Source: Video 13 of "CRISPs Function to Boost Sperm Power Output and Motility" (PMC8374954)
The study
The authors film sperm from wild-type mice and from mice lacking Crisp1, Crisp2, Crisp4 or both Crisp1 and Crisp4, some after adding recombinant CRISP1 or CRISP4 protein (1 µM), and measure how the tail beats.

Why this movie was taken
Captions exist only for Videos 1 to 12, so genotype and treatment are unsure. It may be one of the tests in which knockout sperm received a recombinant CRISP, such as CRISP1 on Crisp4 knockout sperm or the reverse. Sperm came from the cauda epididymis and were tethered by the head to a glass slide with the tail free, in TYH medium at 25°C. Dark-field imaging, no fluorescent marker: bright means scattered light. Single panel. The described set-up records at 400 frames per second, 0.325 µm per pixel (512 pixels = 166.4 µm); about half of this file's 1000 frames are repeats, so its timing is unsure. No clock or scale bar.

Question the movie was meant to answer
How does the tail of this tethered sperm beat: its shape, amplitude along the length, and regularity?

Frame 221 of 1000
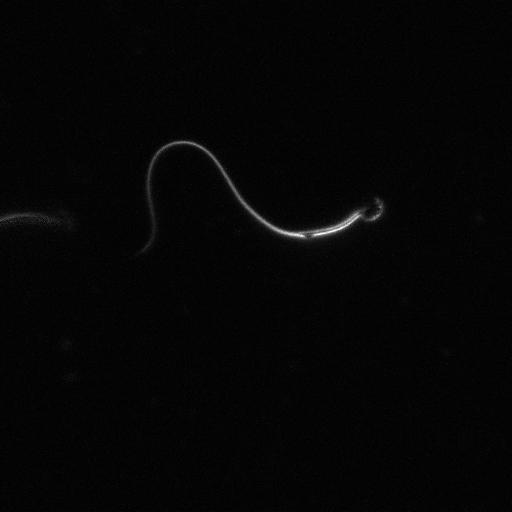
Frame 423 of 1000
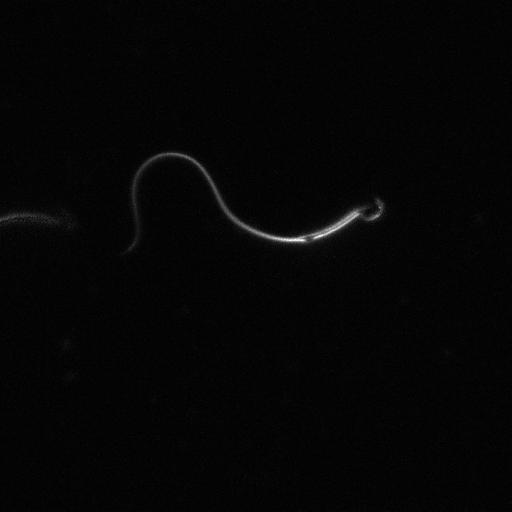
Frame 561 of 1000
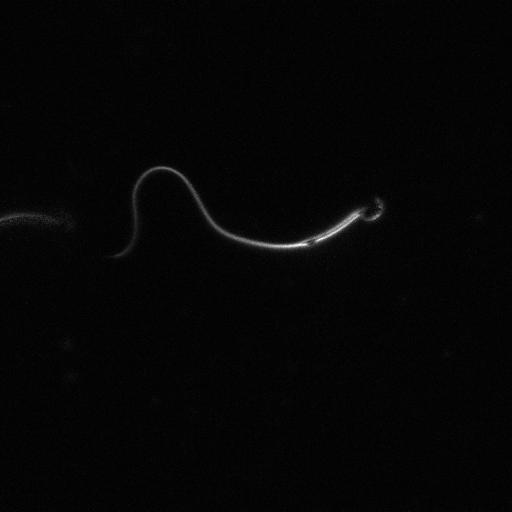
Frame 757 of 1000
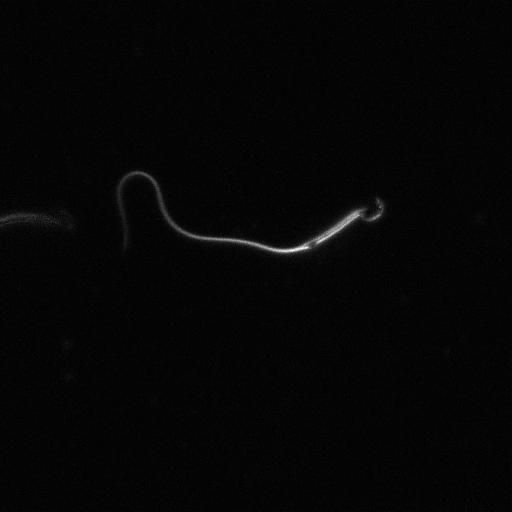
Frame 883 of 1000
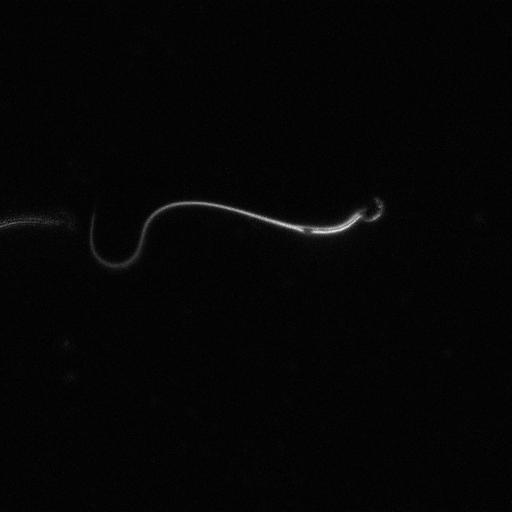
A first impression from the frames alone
Beat length may drift shorter over several beats, then reset to a long one. Frames: trough-to-trough intervals read from the kymograph are roughly 69, 80, 69, 71, 63, 64, 64, then 73, 69, 64, 60, then 75, 73, 66 file frames. The notes' own measurements agree (about 83, 67, 71, 63, 65, 62, then 75, 69, 63, 63, then 70, 70). The variation therefore looks serially ordered: beats shorten over about four or more, then lengthen abruptly. The notes treat it as beat-to-beat irregularity. Inference: the dynein switch that ends the arch could carry memory across beats, for instance through slow calcium, local ATP/ADP or strain build-up. With only 14 intervals and two resets, chance is a real alternative.

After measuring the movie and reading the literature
Beat lengths vary, but the ramp is unproven
In one of six tethered mouse sperm, successive tail beats shorten over a few cycles and then jump back to a long one, but with only 13 intervals and two jumps this may be chance, and no memory in the tail's motor was tested.

What is missing comes first. Whether the tail's motor remembers earlier beats needs minute-long recordings, a second cell and a calcium, ATP or strain readout. None exists here, so the cause is untested.

The observation is partly right. In this one head-tethered mouse sperm, beat lengths run about 79, 68, 71, 66, 64, 60, then 75, 69, 64, 60, then 73, 72, 69 file frames, and two tracking methods agree. Kept frames show no repeats or stalls at the two resets, while the same check finds stalls in Videos 4, 7 and 12. Even frames were not available.

Is the order more than chance? Nine of 12 steps are decreases: p=0.007, or 0.028 allowing for choice of beat phase, and 0.023 without the long first beat. Against it, p is 0.08 at the reader's own troughs and 0.5 at the opposite crossing, and the longest falling run is ordinary. Sawtooth skew gives p=0.074, and the varying half-beat alone 0.08. Lag-1 correlation is nil, but that test cannot see so short a sawtooth. All tests were chosen after looking.

It does not clearly repeat: 0 of 5 other sperm have an excess of decreases once phases are averaged, although one phase of Video 11 does. Neighbouring beats in the others are on average positively correlated, mainly in Videos 11 and 4, so beats are not simply independent. Video 14 adds nothing, being identical to Video 12 in the kept frames.

The firmest result is simpler: longer beats swing further, in 6 of 6 sperm, with 11 of 12 tests significant. At one of two columns in the main movie it is weak, r=0.48, p=0.10. Swing speed is often steadier than duration, so much of this could be geometry and it does not show what ends an arch. In the main movie the half-beat into the upper arch varies more than the return, SD 5.1 against 2.2, p=0.029; none of the five others shows this significantly.

The source paper averages beats. All six main figures and Supplementary Figures 3, 6, 7 and 8 were opened; none plots beat-by-beat timing. Chlamydomonas flagella already show correlated, recurrent intervals and a period-area correlation, and this mouse assay has large cycle-time variability. I judge this a new case of known beat variability, about 65% likely to need no ramp-reset process.

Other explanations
1. Multi-beat memory in the dynein switch. For: p=0.007-0.03 for the order; variation larger in the arch half, p=0.029. Against: 0 of 5 other sperm, two resets, chosen after looking, arch half alone p=0.08; no chemistry or strain measured. About 0.12.
2. Slow drift of state giving positively correlated neighbouring beats. For: Video 11 r1=0.58, p=0.002; pooled z 3.3. Against: main movie r1=0.04, though that test cannot see a sawtooth; Video 4 has stalls. About 0.12.
3. Tether slip or slow rotation. For: head centroid drifts 4.5 px (206.4 to 210.9) and the lower turning point deepens. Against: the drift is monotonic, the intervals reset twice. About 0.08.
4. Repeated, dropped or spliced frames. Against: no stall at either reset, and the same test finds stalls in Videos 4, 7 and 12. Open: even frames unseen. About 0.03.

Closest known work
PMC7616081 (Wan & Goldstein 2014; opened, passages read): Chlamydomonas. Same: interbeat intervals correlated, sometimes recurrent over many beats; per-beat period strongly correlated with per-beat swept area. Differs: alga; no asymmetric ramp-and-reset in the passages read. This already covers the general period-size coupling and beat memory.
PMC8159377 (Nandagiri 2021; opened, passages read): same tethered mouse sperm assay; beating 'periodic but noisy', large variability in cycle times; cycles averaged, no serial order in the passages read.
Ma 2014 (active phase and amplitude fluctuations): cited inside PMC8159377, not read. PMC5680276 and PMC10063217: abstracts only.
Left as new: a beat-by-beat period-swing correlation counted in 6 tethered mouse sperm, and one unreplicated ramp. The first is expected from the above.

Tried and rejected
- Repeated or dropped frames as the cause: no stall at resets in kept frames.
- Lag-1 correlation as evidence against a ramp: no power here.
- A fixed 4-beat rhythm: lag-4 0.22, p=0.11.
- Tether drift: monotonic.
- One half-beat being more variable as a general rule: 0 of 5 other sperm at p<0.05.
- Period-swing correlation as proof of a switch threshold: constant-speed geometry could give much of it.
- Video 14 as a related treatment: kept frames identical to Video 12.
- Absolute timing: measured rates disagree with captions in several files (Video 7: 9.7 against 4.7 Hz), so only relative intervals are used.

